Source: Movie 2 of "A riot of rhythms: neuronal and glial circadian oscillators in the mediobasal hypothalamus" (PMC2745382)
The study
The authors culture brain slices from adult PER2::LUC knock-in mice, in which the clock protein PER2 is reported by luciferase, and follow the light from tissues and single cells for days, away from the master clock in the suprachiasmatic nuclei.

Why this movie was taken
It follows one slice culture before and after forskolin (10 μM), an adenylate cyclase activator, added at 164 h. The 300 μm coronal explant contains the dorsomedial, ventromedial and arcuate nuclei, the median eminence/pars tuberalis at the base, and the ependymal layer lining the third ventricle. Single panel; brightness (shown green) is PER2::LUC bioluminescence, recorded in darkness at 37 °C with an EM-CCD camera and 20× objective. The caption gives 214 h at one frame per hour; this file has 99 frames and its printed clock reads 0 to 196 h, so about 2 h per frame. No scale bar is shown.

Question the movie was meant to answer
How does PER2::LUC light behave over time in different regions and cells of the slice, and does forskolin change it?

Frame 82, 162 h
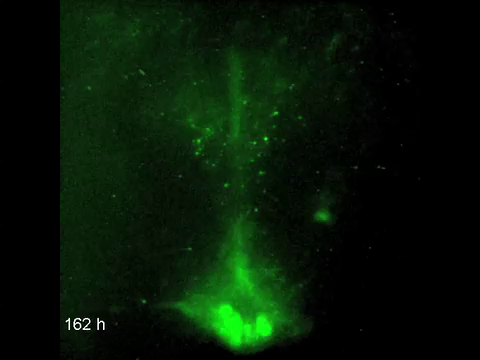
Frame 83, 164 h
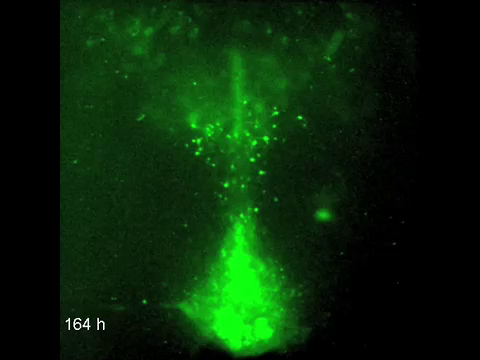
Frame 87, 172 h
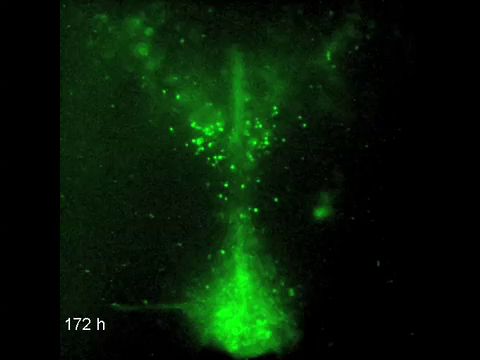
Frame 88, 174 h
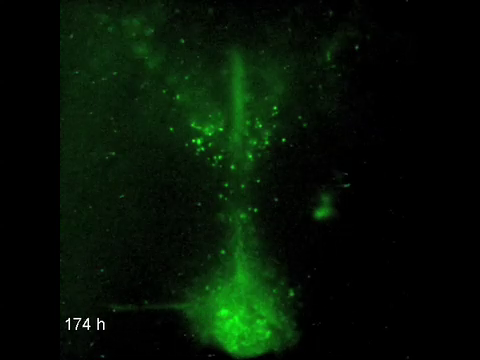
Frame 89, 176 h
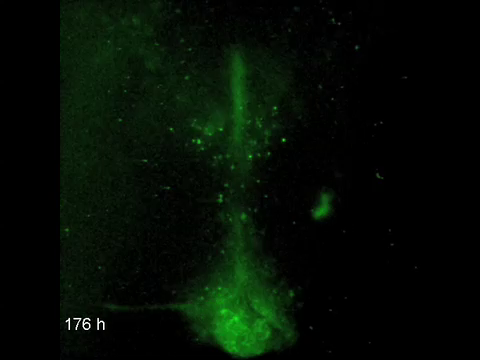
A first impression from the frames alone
Light falls below the pre-forskolin plateau at about 178 h, then rebounds: an undershoot that a simple added pulse does not explain. Frames: at 156 h the midline streak and basal clumps hold a moderate plateau. At 178 h both look clearly dimmer than that, although the surge has just ended and the lateral source and ependymal band still glow. Both regions then climb to near saturation by 190 h. Inference: if forskolin only added an acute PER2 pulse to scattered clocks, light should decay back to the plateau. A population of mixed phases should drop below its own mean only if many cells reach trough together or each cell's trough deepens. The undershoot is therefore better evidence for realignment than the surge itself, and the notes did not use it. Strong PER/CRY feedback after over-induction could also give one undershoot, but the large rebound makes repression alone less complete.

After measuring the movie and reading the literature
Clock light dips, then rebounds, after forskolin
About 15 hours after forskolin, clock-protein light at the base of the hypothalamus does fall below its earlier level before surging again, but the paper already plots such a dip, and it looks like the first trough of a restarted daily rhythm rather than special proof that cells were realigned.

The dip is real in this slice. Light at the base holds 67.7±0.7 display units at 140-158 h, surges after forskolin, falls to 49.2 at 180 h and climbs to 141 at 190 h; the midline streak goes from 86.7 to 49.4 to 190. Of 241 bright arcuate/median eminence patches, 91% fall below their own earlier level; bright spots chosen before treatment do so in 43 of 63 cases. The tissue shifts at the medium change, but position-free measures keep the dip, and background and clipping work against it. These are movie values, not photon counts.

It is not general. Ependyma and DMHc trough at the same hour yet stay above their earlier level. In Movie 1 the trough is 1.04-1.11 of the earlier level in raw values and 0.56-0.85 only after background removal.

What was not tested comes first: there is no vehicle movie, and single-cell realignment could not be measured here. Ring-subtracted spots gave coherence 0.18 before and 0.70 after, but in different spots; the same positions followed through gave 0.16, and the test failed its positive control at early times.

The best explanation is therefore kept at tissue level: forskolin restarts a large daily rhythm, and this is its first trough. All four regions measured trough at 178-180 h and peak again at 188-190 h, and Movie 1 shows further cycles. The cycle mean is about twice the earlier level, so alignment of unchanged clocks is not enough.

The reader's inference is partly right. A simple added pulse does not explain dip plus rebound. But the dip cannot separate realigned phases from larger swings or restarted silent clocks: a toy population of silent damped oscillators undershoots and rebounds too, and two regions rebound without a dip.

The source paper already has it. Fig. 9B plots an ME/PT dip from about 48 to about 25 near 180 h with a rebound, in a control slice whose timing matches this movie; its food-deprived slice has no clear dip. Fig. 7B, probably Movie 1's slice, shows Arc and ME/PT troughs not below the earlier level. Resynchronization and increased amplitude are reported separately from tracked cells. In the passages read, the text does not remark on the undershoot.

Forskolin was a complete medium change. Control medium gives a spike and small dip without revived rhythm, and a companion study found no arcuate amplitude gain with control change, n=4. Resetting of desynchronized cells by forskolin is known. A correct observation of a known response; only the number is added.

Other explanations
1. Restart of damped or silent cellular clocks with little true realignment. For: toy model gives the same shape; patch rhythms before are weak; published single-cell data cannot decide damped versus self-sustained; my realignment test is inconclusive. Against: the paper's tracked cells were rhythmic but scattered before. Contributor about 0.6; sole cause about 0.15.
2. Medium change alone (fresh medium, luciferin). Untested in the movies. For: complete medium change; background jumps at treatment in both movies; S1 shows a spike and small dip after control medium; Fig. 6A jumps at medium changes. Against: the S1 control response dies out, about -35 versus -220 by eye; companion paper, Arc amplitude change -20.6±12.3 (n=4) control versus 143±36 (n=4) forskolin. Main cause of dip and rebound: about 0.05.
3. One-off repression by over-induced PER/CRY. Against: large rebound and repeated cycles. Sole cause about 0.05.
4. Defocus, movement, clipping. For: tissue shift at 162 h. Against: rank-based and large-ROI tests; clipping acts the other way; the paper's Fig. 9B shows an ME/PT dip too. About 0.03.

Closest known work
Nearest: PMC2745382 (source; passages, figures and supplement opened): plots an ME/PT dip and rebound in Fig. 9B and tests realignment and amplitude in tracked cells. Left as new: only a number for the dip in this movie.
PMC10192398 (opened, passages): forskolin resets desynchronized NIH3T3 cells to a common phase and the averaged rhythm returns; same logic, other cells and reporters.
PMC3084722 (opened, passages): same tissues and reporter; forskolin raises Arc and DMH amplitude, control change does not.
PMC3911982 (opened, passages): medium changes alone reset phase and amplitude in hepatocytes; different tissue.
PMC2776301 (opened, passages): damped and self-sustained models both fit single-cell data.

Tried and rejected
Blur/movement (rank-based means, big ROI, sharpness). Clipping, saturation, repeated frames. Undershoot as a general marker of realignment (fails in DMHc and ependyma; toy model). Raw undershoot in Movie 1 (absent). Ring-subtracted spot coherence as a test of realignment: fails its positive control in Movie 2 ARC/base (0.17 early), so not used. A check was a script error, rerun as a check. Individual cells were not tracked across the tissue shift.

